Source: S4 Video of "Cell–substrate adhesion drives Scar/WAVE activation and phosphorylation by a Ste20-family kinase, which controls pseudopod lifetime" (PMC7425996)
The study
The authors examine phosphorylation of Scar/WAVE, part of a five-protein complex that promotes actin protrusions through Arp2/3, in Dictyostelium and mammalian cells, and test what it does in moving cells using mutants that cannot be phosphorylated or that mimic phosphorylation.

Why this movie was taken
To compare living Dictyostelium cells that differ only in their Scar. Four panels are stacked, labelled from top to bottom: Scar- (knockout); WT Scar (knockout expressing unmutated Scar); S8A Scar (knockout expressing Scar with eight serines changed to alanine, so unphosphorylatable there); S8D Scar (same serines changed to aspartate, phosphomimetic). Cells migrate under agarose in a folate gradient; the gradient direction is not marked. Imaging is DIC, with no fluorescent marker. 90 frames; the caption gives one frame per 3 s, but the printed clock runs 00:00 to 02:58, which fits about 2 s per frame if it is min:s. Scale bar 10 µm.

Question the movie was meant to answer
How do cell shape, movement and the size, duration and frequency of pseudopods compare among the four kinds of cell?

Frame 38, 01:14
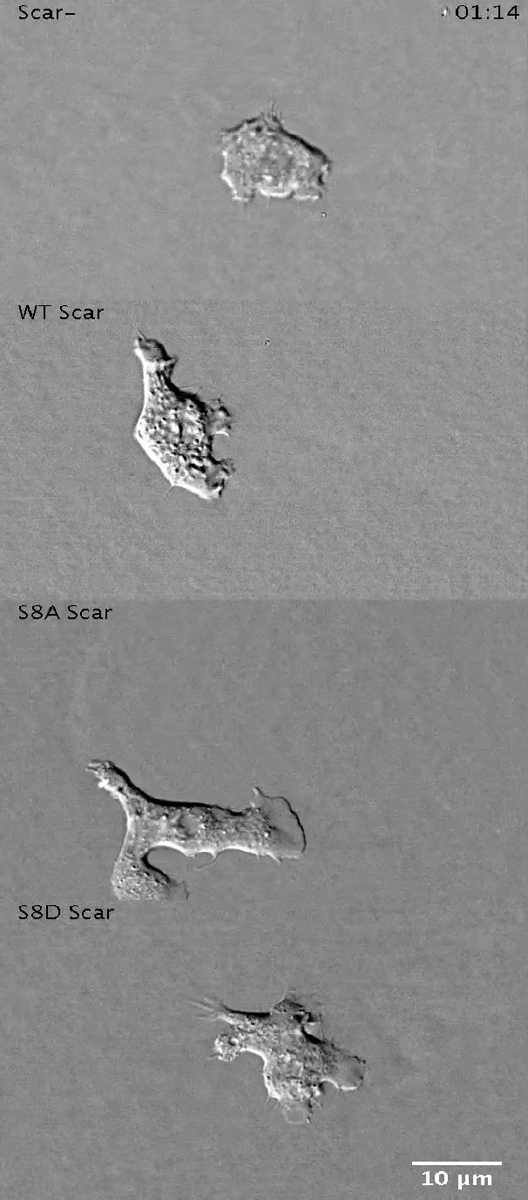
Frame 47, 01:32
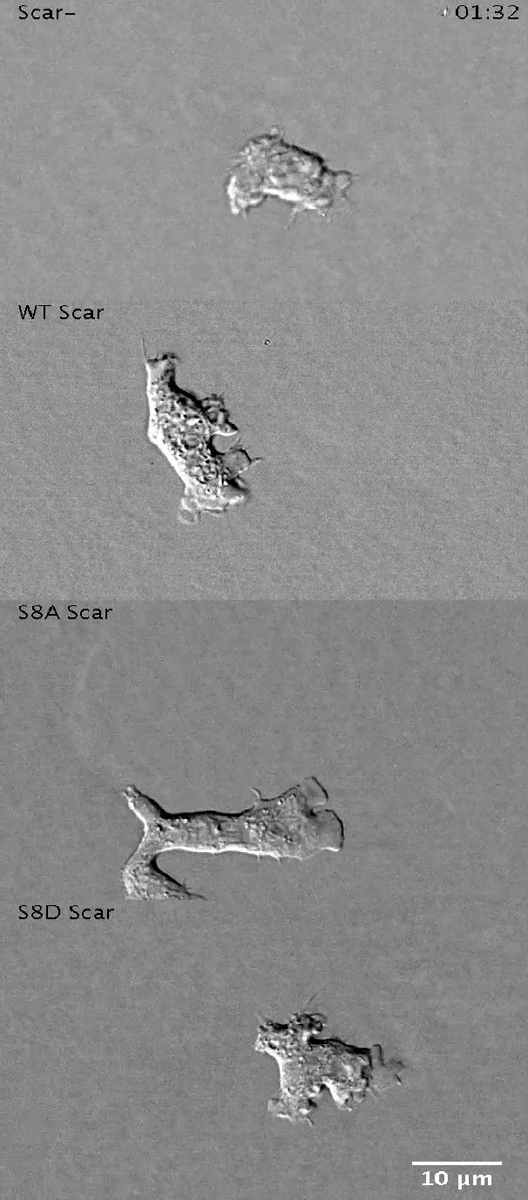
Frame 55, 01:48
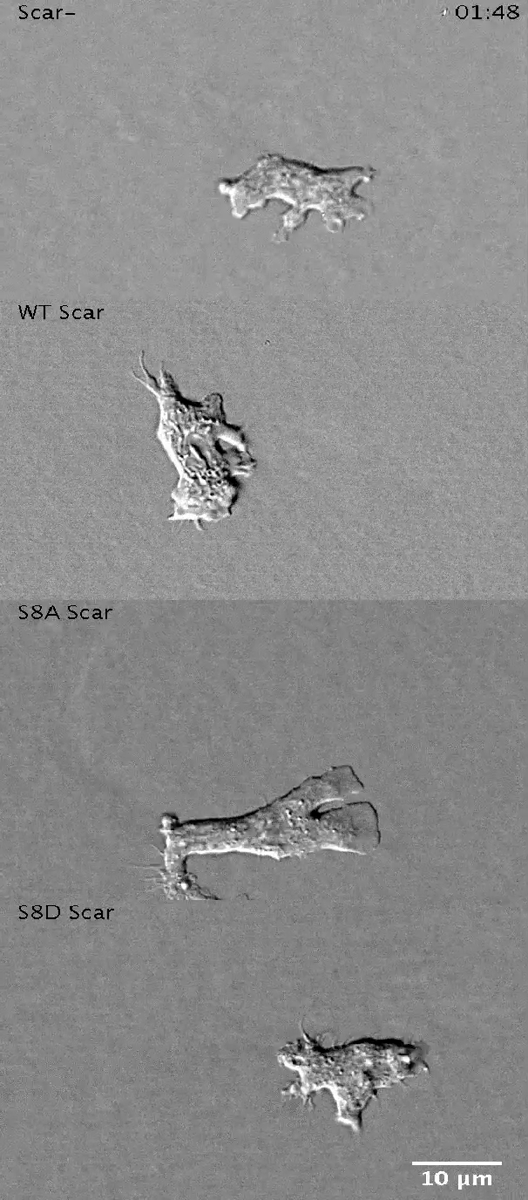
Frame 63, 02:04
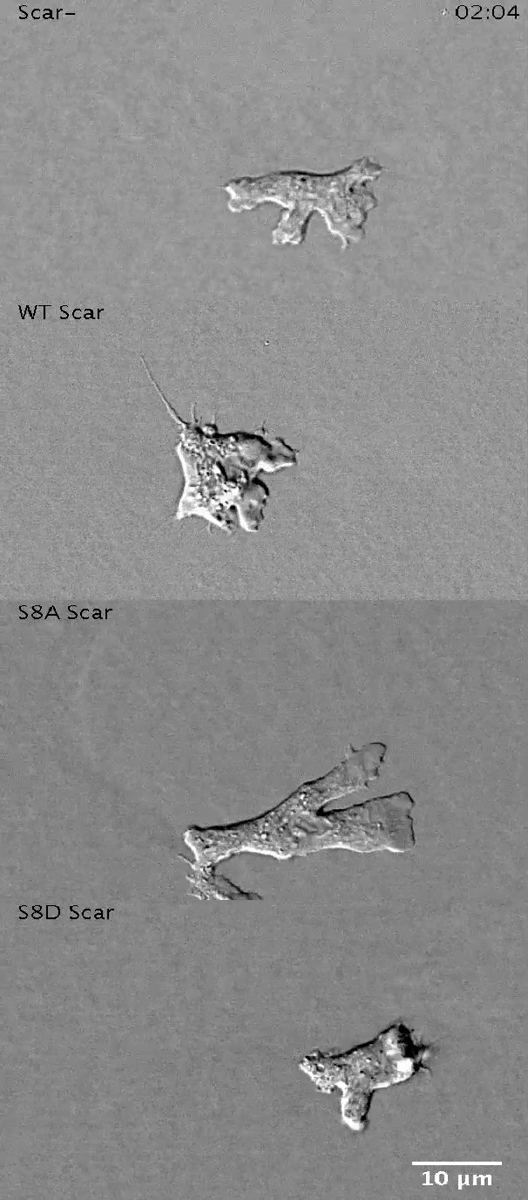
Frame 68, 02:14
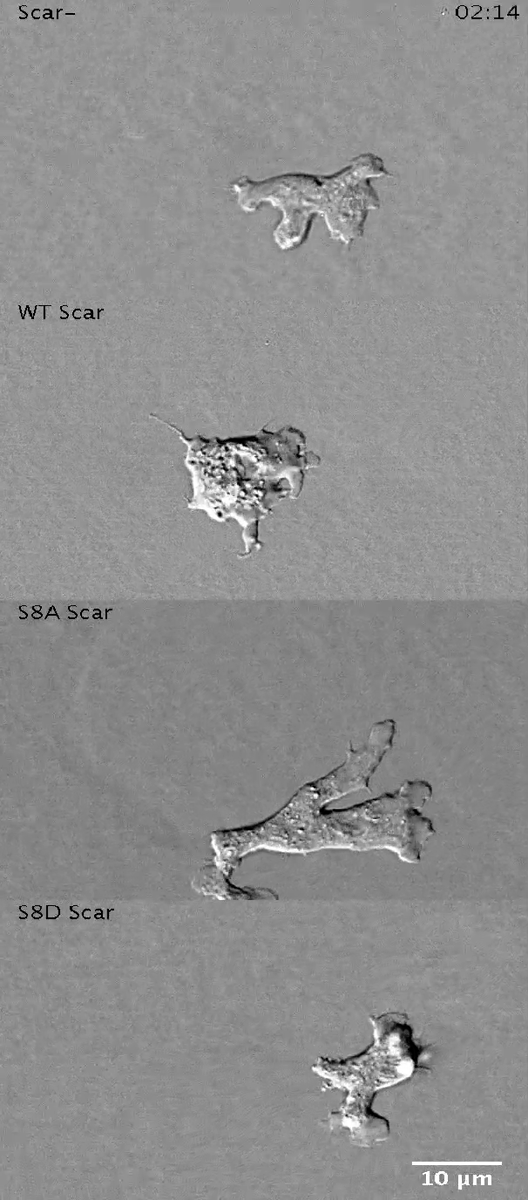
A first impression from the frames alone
S8A front splits around a cleft base that stays almost fixed to the substrate while both tips advance. Seen: small notches at about 01:20 become a cleft, and its base barely moves while each flanking lobe advances by micrometres until the cell is Y-shaped. Nothing is seen retracting to carve the cleft; it deepens because the flanks leave it behind. Inference: assembly stops at one small patch and does not restart, although the membrane on both sides remains highly protrusive. That would need local refractoriness, an adhesion or fold pinning the edge, or depletion of complex, and a simple 'S8A stays on everywhere' model would not predict it. From other work, pseudopod splitting is common in Dictyostelium, so the unusual part is the fixed base and its duration (about a minute), not the splitting.

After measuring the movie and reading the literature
Forked cell front with a nearly stationary cleft
In one amoeba carrying unphosphorylatable Scar the front splits in two and the fork's base creeps only 2 µm in about a minute, most simply because that bit of edge stops growing while both sides carry on.

What cannot be shown comes first: the S4 cell has no Scar, actin or adhesion label, so why its cleft stays put is inferred, not seen. The observation rests on one S8A cell and one tracked cleft; the label evidence rests on one split in one other S8A cell.

Amoebae often change direction by splitting the leading pseudopod. In this S8A cell a broad thin front gains a notch at frames 39-41 that becomes a deep cleft. Between frames 46 and 74 its base creeps forward 1.8 µm, and over frames 46-62 it moves at 13% of the speed of the lower tip. It shows no net retreat. Background texture drifts, but the result survives either reference. The first reader's range to frame 90 is too long: from frame 78 the base goes forward 4.7 µm, while the upper arm has thinned and only the lower lobe's daughters advance.

Does a still base need a special cause? Flank spikes of the same cell are also nearly still until the body passes. Of three notches in this cell one was still for about a minute, one moved about 15 px before settling, and one refilled by frame 62. A standing cleft is also visible in the single Scar- cell, and a sepA- front splits into a Y, by eye. So clefts are not restricted to S8A; whether they last longer in S8A was not counted.

S5 offers part of the test that the reader asked for. In another S8A cell the Scar rim dims on one side from frame 35, unsteadily (2.2 at frame 37), and reaches cytoplasmic level at frame 39 as the dent grows, with bright lobes either side. The reader's refuting result, equal complex at notch and tips, did not occur. But another brief dip made no cleft, loss and dent cannot be ordered at 3 s per frame, and the S5 base is still only over frames 52-59; over frames 46-60 it moves 4.8 µm, possibly in part by re-cropping.

The source says that rescued cells split frequently and reports longer S8A pseudopods and patches; it does not plot cleft bases. Long-lived is not permanent, so local loss does not conflict with it. Splitting as the main source of pseudopods is established, and protrusions of adherent Dictyostelium are known to stop relative to the surface. I judge the still base real for about a minute, over-extended in time, and of a known kind; pinning, refractoriness and depletion remain untested.

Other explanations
(1) Physical pin (adhesion or fold) at the base, 0.10. For: dark steep spot at the base from about frame 42. Against: a steep thick edge looks the same in DIC; the base creeps forward and later moves freely. Needs an adhesion marker; cannot be run. (2) Special local refractoriness beyond ordinary absence of complex, 0.07. For: no regrowth for about a minute. Against: another notch in the same lobe refilled within about 6 frames; pseudopods elsewhere are usually inhibited while one extends. (3) Depletion of complex by the two tips, 0.06: in S5 both lobes stay bright, which neither proves nor excludes it. (4) Carving by retraction, 0.01: no net retreat. (5) Drift or tracking artefact, 0.01: result holds in either reference.

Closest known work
PMC3305346 (opened in passages), nearest: adherent Dictyostelium 'protrusions stop moving relative to the surface, and the boundary shape thus reflects the history of protrusive motion'; curvature peaks at the sides are stationary on the substrate. Same: non-advancing edge features stay put as the front moves on. Differs: convex side bumps in other strains on open surfaces, not a concave cleft under agarose in S8A. PMC3096608 (opened): around 90% of new pseudopods arise by splitting; DIC and feedback model. Differs: no cleft tracking, no S8A. PMC7465517 (opened): inhibition of further pseudopods. Abstracts only: PMC12088397 (competing split pseudopods, finite actin), PMC2668753, PMC2920832. Source PMC7425996 (opened): frequent splitting, longer S8A patches. Left as new: only the cleft-base speed number for one S8A cell, and the Scar-loss time course at one S5 notch.

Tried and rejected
Flood-fill segmentation failed on noisy DIC; replaced by the dark-apex tracker with overlay, whose marker sits some px inside the apex at times. Before frame 46 positions are eye-read. Phase-correlation drift was contaminated in some regions; block matching and the trail were used. WT, Scar-, sepA- and S9 clefts were judged by eye; no WT-S8A difference in base drift can be claimed. S9 frames 84-92 leave the crop. My first version's claims that the second cleft was as still as the first from frame 66, and that the lower lobe stalled from frame 70, were wrong and are withdrawn. Searches cover open papers only.

